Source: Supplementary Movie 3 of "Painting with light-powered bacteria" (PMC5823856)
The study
The authors use smooth-swimming (cheY-deleted) E. coli carrying proteorhodopsin, a proton pump driven by green light. Once oxygen in the sealed chamber is used up, these cells are expected to swim only when lit with green light. The authors project light patterns onto them with a digital mirror device and study how the population responds.

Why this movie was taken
It is a timelapse of a dense cell suspension (probably strain AD10, also lacking the ATP synthase genes; not stated for this movie) in a 20 µm-high chamber. Cells begin stationary and uniformly spread. At 0:00 a 'UoE' pattern is switched on with bright letters on a dark background; at 9 min it is inverted to dark letters on a bright background. Phase contrast, 10x objective, red imaging light that does not activate the pump; no fluorescent marker. Grey level is not a simple measure of density; graininess (local intensity variance) follows it better. The yellow square marks the outline of the 'o'. Clock is min:s, -1:00 to 26:20. Pattern strokes are about 90 µm wide; no scale bar.

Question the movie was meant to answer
How does the spatial distribution of the cells respond over time to the projected pattern and to its inversion?

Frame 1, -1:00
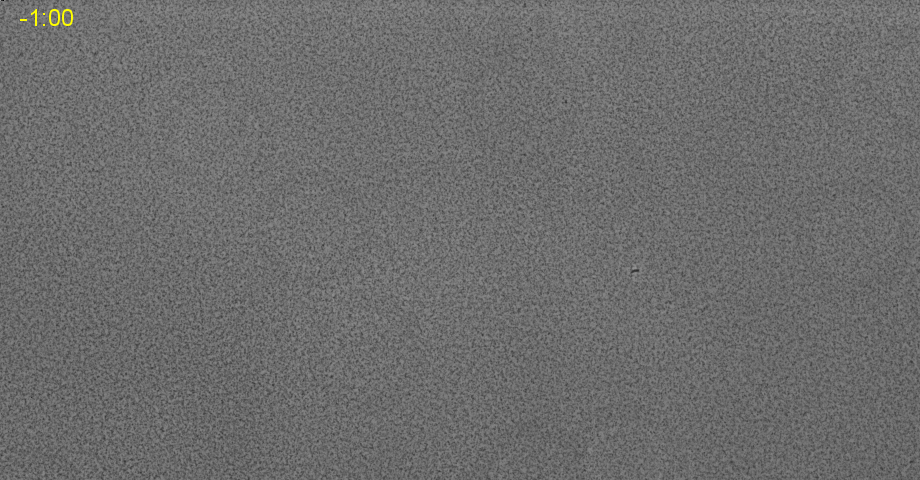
Each bacterium here is a swimmer whose flagellar motors run on the proton motive force, the proton gradient and voltage across its inner membrane. Respiration normally maintains that force, but once the sealed cells have used up the oxygen, proteorhodopsin must do it, pumping protons outward only under green light. Without CheY the motors do not switch to the tumbling direction, so cells swim smoothly, turning only through rotational diffusion and encounters with neighbours or walls, and cannot steer by chemotaxis. If this is AD10, losing the ATP synthase matters too: in the dark that enzyme can run backwards, burning ATP to pump protons out, so its absence should let the motors stop soon after the light goes.

A light pattern therefore becomes a map of swimming speed. The experiment asks whether that map alone redistributes cells; theory predicts that swimmers gather where they move slowly.

At -1:00 the population is evenly spread, with the same fine grain of cells across the field and no letter or edge inside the future "o" region. The faint, broad shading lacks matching changes in grain, so it is probably uneven illumination. One frame cannot show motion; that the cells are unpowered and stationary comes from the background.

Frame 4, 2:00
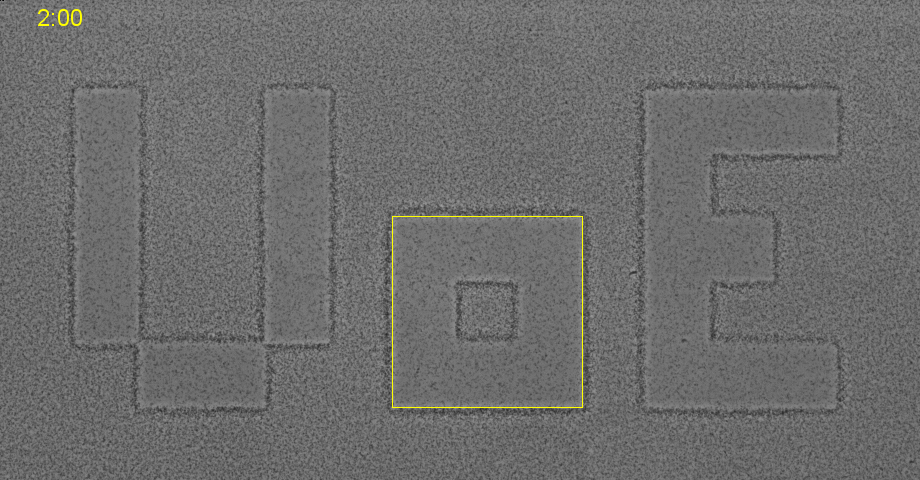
The lit cells have powered up and are swimming out of the letters, and they stop as soon as they cross into the dark. Between 0:00 and 1:00 the letter interiors lose about a quarter of their grain while a dense rim of cells builds just outside every edge, including inside the dark hole of the "o". By 2:00 the rims are stronger and more than half of the interior grain has gone, though emptying is not finished. This continued thinning under constant light favours real export over an optical effect of the pattern.

The traffic is effectively one-way: proteorhodopsin sustains the proton motive force in the light, but a cell that strays out loses it and cannot swim back. No steering is needed. The rim is only about 10 µm wide, so at typical E. coli speeds motors probably stop within a second or so; in AD10, stopping takes well under a second (PMC6534614). Cells deeper in the dark largely keep their places from minute to minute while the grain in the light is completely reshuffled, as expected if only the lit cells swim. The stragglers may be non-motile or still swimming; frames a minute apart cannot say.

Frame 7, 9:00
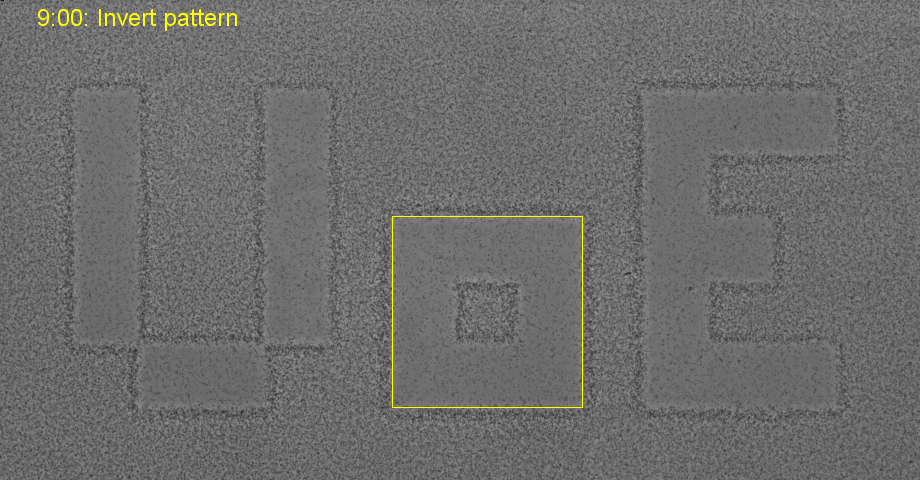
The letters have almost finished emptying, and the population is close to a steady pattern. Lit interiors lose more cells between 2:00 and 5:00 but change little by 8:00, so most cells able to swim out have probably left. The sparse specks that remain are probably mainly non-motile cells, although frames minutes apart cannot show whether any still swim; up to about 20% of AD10 cells were non-motile in other work (PMC6534614).

The rims hold their place: they widen only from about 11 to 13 µm between 2:00 and 8:00, becoming more ragged on their dark side, while grain in the hole of the "o" rises. Stopped cells still undergo Brownian motion, but slowly. A real-time recording of the start of this experiment gives a diffusivity of roughly 0.04 µm²/s for the crowded, unlit cells, enough to carry them only about 5 µm in six minutes, which fits rims that blur so little. Any that drift back into the light should repower and swim until they leave again, which would keep the inner edge crisp.

At 9:00 the light is inverted, but the letters remain depleted: no refilling is visible yet. The rims are looser than at 8:00, about 17–20 µm wide; why they spread more in this minute than in the previous six is unclear.

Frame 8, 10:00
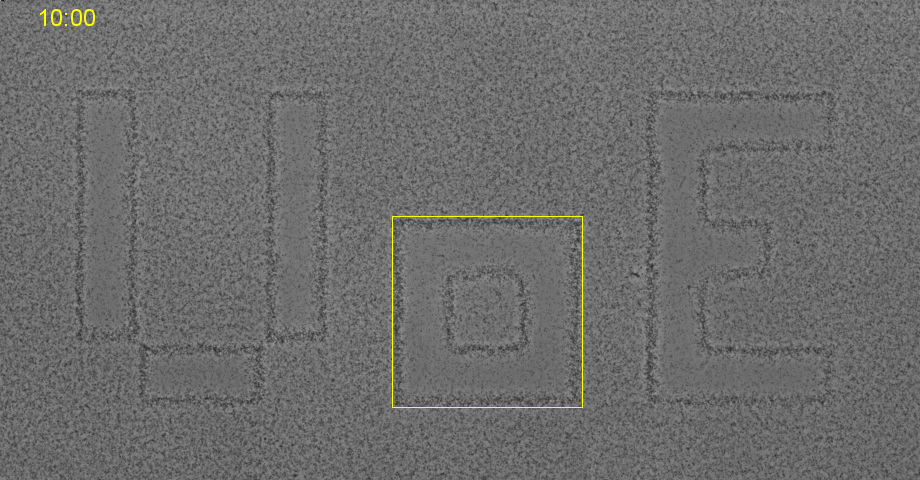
The newly lit background cells have repowered, and the one-way trap now works in reverse: cells swim into the darkened letters and stall just inside. Within a minute the old rims outside the letters have dispersed, and dense new rims line the inner side of every edge. A real-time recording of this inversion shows the order: the old rims start to scatter after about 10 s and are largely gone by 30 s, as new ones appear. The formerly crowded hole of the "o" is visibly thinned, with its cells now probably making up much of the rim around it, within the dark stroke. Cells parked in the dark for minutes were therefore still viable, and proteorhodopsin restored their proton motive force within tens of seconds.

The letter cores remain nearly empty. The new rims are only about 13 µm wide and centred roughly 10 µm inside the edge, so entering cells probably lose motor power within a second or so and get little farther; some stray light near the edge could let them reach this depth. Brownian motion of stalled cells is too slow to fill 90 µm strokes within minutes, so any quick filling would need another process. The hole drains visibly because its stock is small; the background still keeps its dense grain.

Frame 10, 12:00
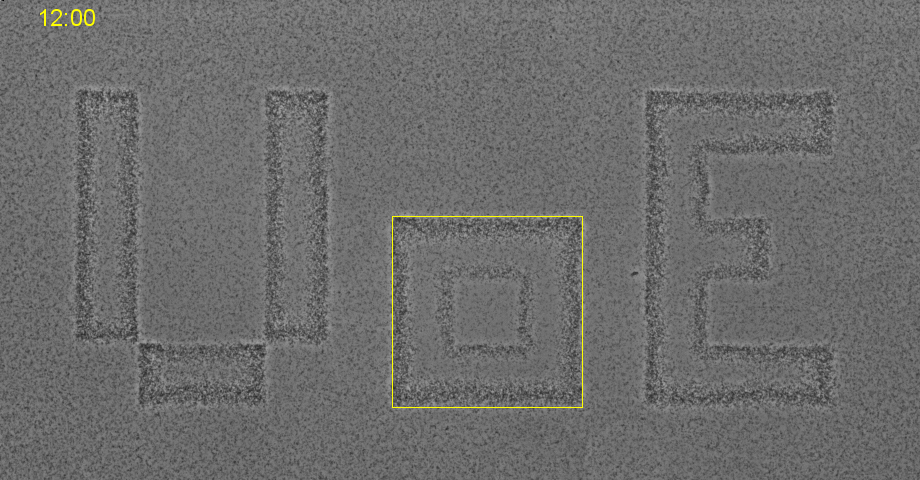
The illuminated cells keep swimming into the dark letters and stalling there, so the letters fill as their surroundings drain. The rims roughly double in depth, to about 25 µm. Enclosed areas drain first: the space between the arms of the "U" loses about half its grain and the bays of the "E" thin too, while the open field has only begun to thin. Smooth swimmers can probably cover hundreds of micrometres in two minutes; an effective diffusivity near 10³ µm²/s was reported for AD10 (PMC6534614). The letters should therefore draw on a wide catchment.

The "o" hole is a useful contrast. With its small stock nearly spent, its rim broadens but grows fainter, while the well-supplied outer rim strengthens.

Grain also appears in the stroke cores, notably in the base of the "U". Stalled cells, at the 0.04–0.1 µm²/s typical of this sample, would spread only some 5–6 µm in three minutes and could not reach 45 µm inward. Slower-stopping cells, stray light or pushing by new arrivals probably contribute. The grain inside the letters is almost wholly rearranged from one minute to the next, whereas undisturbed dark cells kept about half of their pattern, so the dark population is being stirred, replaced, or both.

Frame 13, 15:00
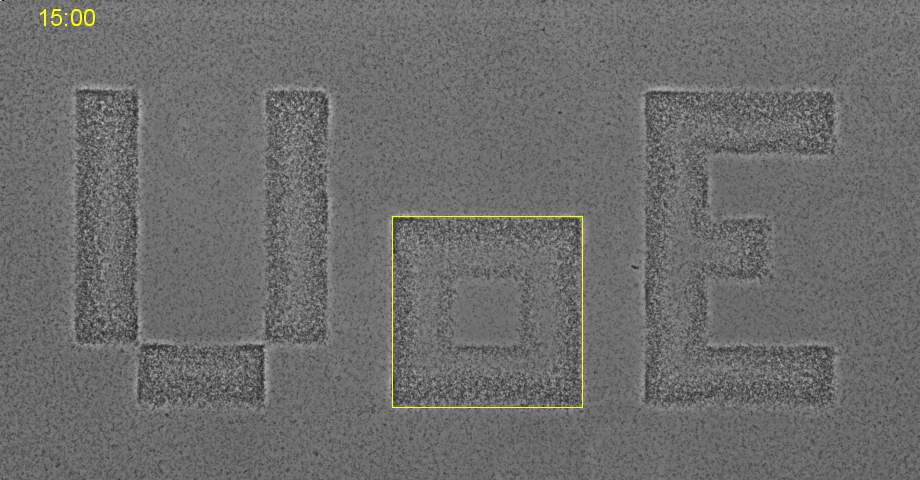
The letters are filling inward with stalled cells, and how full each stroke is depends on how many swimmers can reach its edges. Between 12:00 and 15:00 the opposing rims of the "U" widen until they largely merge, leaving a paler seam; the spine of the "E" keeps a more obvious one. The lit field around them continues to thin. The space between the arms of the "U" is down to sparse specks, probably mostly non-motile cells, while the open field still holds more.

The "o" stroke is just as wide but lags, because its dark ring isolates the hole: swimmers from outside stall before they can cross, so the inner rim gains little while the outer one deepens to roughly 30–40 µm.

Brownian motion alone would carry stalled cells less than 10 µm in six minutes, so pushing or stirring by new arrivals probably helps, as may slow-stopping cells or stray light. In support, even the densely filled arms are still largely rearranged from minute to minute. The borders with the light become sharper and creep a few micrometres outward as stalled cells pack up to them, presumably because cells drifting out repower and are soon caught again.

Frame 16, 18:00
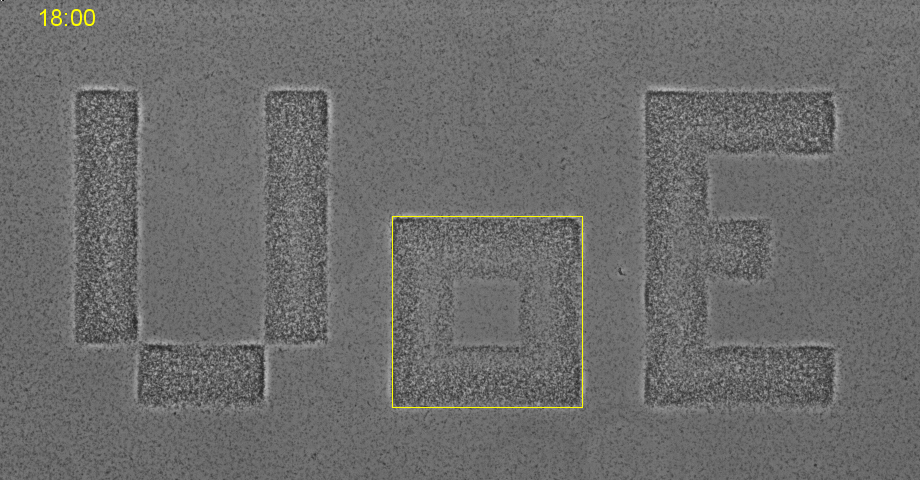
Import into the letters is slowing but continues as the supply of swimmers runs down. Between 15:00 and 18:00 the grain of the letters rises by about a tenth. The sparse specks between the arms of the "U" change only slightly, so that enclosed area is nearly spent, while the open field goes on thinning gradually. The pale seams inside the strokes keep closing, almost gone from one arm of the "U" but still faint in the other and in the spine of the "E".

The seams in the "U" close without the flanking bands losing grain, so added cells, not only levelling of those already there, probably fill them. Brownian spreading of only some 5 µm in three minutes would contribute little. Cells in the filled arms of the "U" now keep more of their arrangement from minute to minute than at 15:00, as expected if fewer arrivals stir them. Strokes bordering open field look fuller than those facing the "o" or enclosed bays, probably because neighbouring letters share a catchment.

In the "o", the outer band has spread inward toward the weak inner one, so externally supplied cells are probably reaching the core. The borders stay sharp, which suggests recapture of escaping cells continues.

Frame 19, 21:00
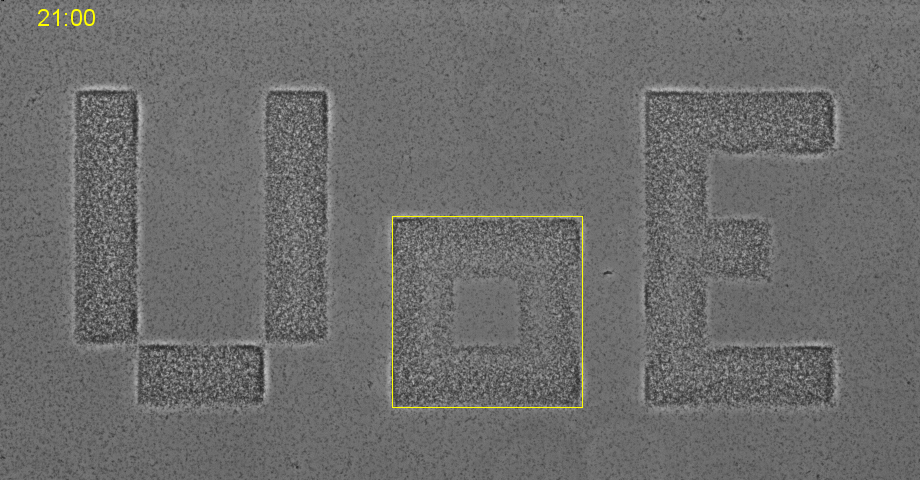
Import into the dark letters continues slowly, and the open field is the remaining source. Between 18:00 and 21:00 the letters gain a few per cent in grain, while the open field around them still thins by about a tenth. The space between the arms of the "U" barely changes, and its specks persist at about the same density. Twelve minutes of light has not cleared them, which strengthens the case that most are non-motile, though some could be swimmers exchanging with the letters.

Inside the dark, the paler seams in the right arm of the "U" and the spine of the "E" have almost gone. Packed cells in the "U" now keep more than half of their arrangement from one minute to the next, so they are largely parked. In the "o", the two bands have nearly joined along the lower side, but a pale seam still separates them on the flanks, most clearly toward the "E", and the stroke is denser on its outer side. Brownian motion of stalled cells would take hours to level a gradient across 90 µm, so this imbalance probably preserves a record of where the swimmers entered. The borders with the light remain sharp, so recapture probably still balances escape.

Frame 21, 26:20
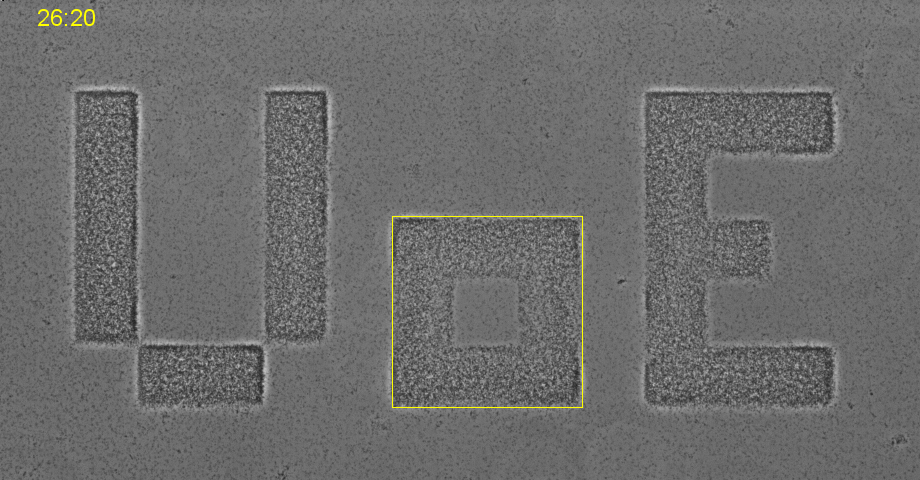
The population is approaching a pattern that reverses the one before the inversion: dark letters packed with stalled cells in a sparse, lit field. It has not quite settled. Between 21:00 and 26:20 the open field loses roughly another quarter of its grain, bringing it close to the sparse space between the arms of the "U", so the recruitable stock is nearly used up. The specks there persist. The filled arms of the "U" change little, while the "o" still gains cells.

The arms of the "U" and the spine of the "E" now have an almost uniform grain. In the "o", the pale seams have largely closed, but the inner part of the stroke remains less dense than the outer. That imbalance still fits a supply coming mainly from outside, and stalled cells hardly redistribute: Brownian spreading over this interval is probably under 10 µm, and cells in the full "U" keep most of their arrangement between 21:00 and 22:00.

The borders stay sharp after 17 minutes, although free spreading should have blurred them by roughly 10 µm. Light therefore probably still maintains the pattern by repowering escapees, which swim until the dark recaptures them.

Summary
Each cell's flagellar motors run on proton motive force, which in this oxygen-depleted chamber comes from proteorhodopsin in green light. Without CheY, cells swim smoothly and do not steer, so light sets where they move and darkness where they stop. At -1:00 the population is evenly spread. Once the letters are lit at 0:00, cells leave them and stall just outside; dense rims appear by 1:00, and the letters are largely emptied by 5:00–8:00, leaving sparse specks. After inversion at 9:00, the background cells repower. By 10:00 the old rims have dispersed and new ones line the inside of every letter edge. Rims deepen by 12:00 as enclosed areas drain first and the open field follows. The "U" is largely filled by 15:00, the spine of the "E" by about 18:00–21:00, and the "o" last. Import slows but continues to 26:20, fed by the still-thinning open field, while packed cells become almost motionless and sharp borders suggest that escapees are repowered and recaptured.

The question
Cells redistribute from light into dark, first at the edges, and inversion reverses the pattern. The movie answers this clearly in qualitative terms: compare the uniform field at -1:00, emptied letters with outer rims at 8:00, inner rims at 12:00, and filled letters in a sparse field at 26:20. Rims form within a minute, filling a stroke takes about 6–9 minutes in the "U" and longer in the "o", and a steady state is approached but not quite reached. The mechanism is answered only partly. Stalling in the dark fits the edge accumulation, and dark cells keep their arrangement far longer than lit ones, but these frames do not show individual speeds, stopping times or exchange across borders, and grain gives relative, not absolute, density.

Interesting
First, the stroke cores gain cells by 12:00, much sooner than Brownian motion allows: stalled cells in this sample diffuse at only about 0.04–0.1 µm²/s, some 5–6 µm in three minutes. The dark letters are also strongly rearranged each minute while they fill, and the "U" then settles as import slows. Arriving swimmers may push or stir stalled cells, or some cells may stop slowly; stray light is an alternative. Confidence is high that Brownian motion is not enough, low on which alternative acts. Tracking labelled non-motile tracers and single-cell stopping, and measuring the projected light profile, would separate these.

Second, sparse specks persist in the lit areas through long illumination. They are probably mostly non-motile cells, which made up as much as about 20% of AD10 in other work (PMC6534614), perhaps lacking working flagella or enough proteorhodopsin, but could include swimmers exchanging with the dark. Confidence is moderate; high-magnification tracking with flagellar staining and proteorhodopsin measurement would tell.

Third, the "o" fills late, mainly from outside, because its hole is soon drained and the inner rim then gains little; its inner side is still the less dense at 26:20. Local swimmer supply, limited by the dark ring and neighbouring letters, probably sets filling. Confidence is fairly high for the hole, lower for competition between letters. Varying hole size, letter spacing and starting density would test it.

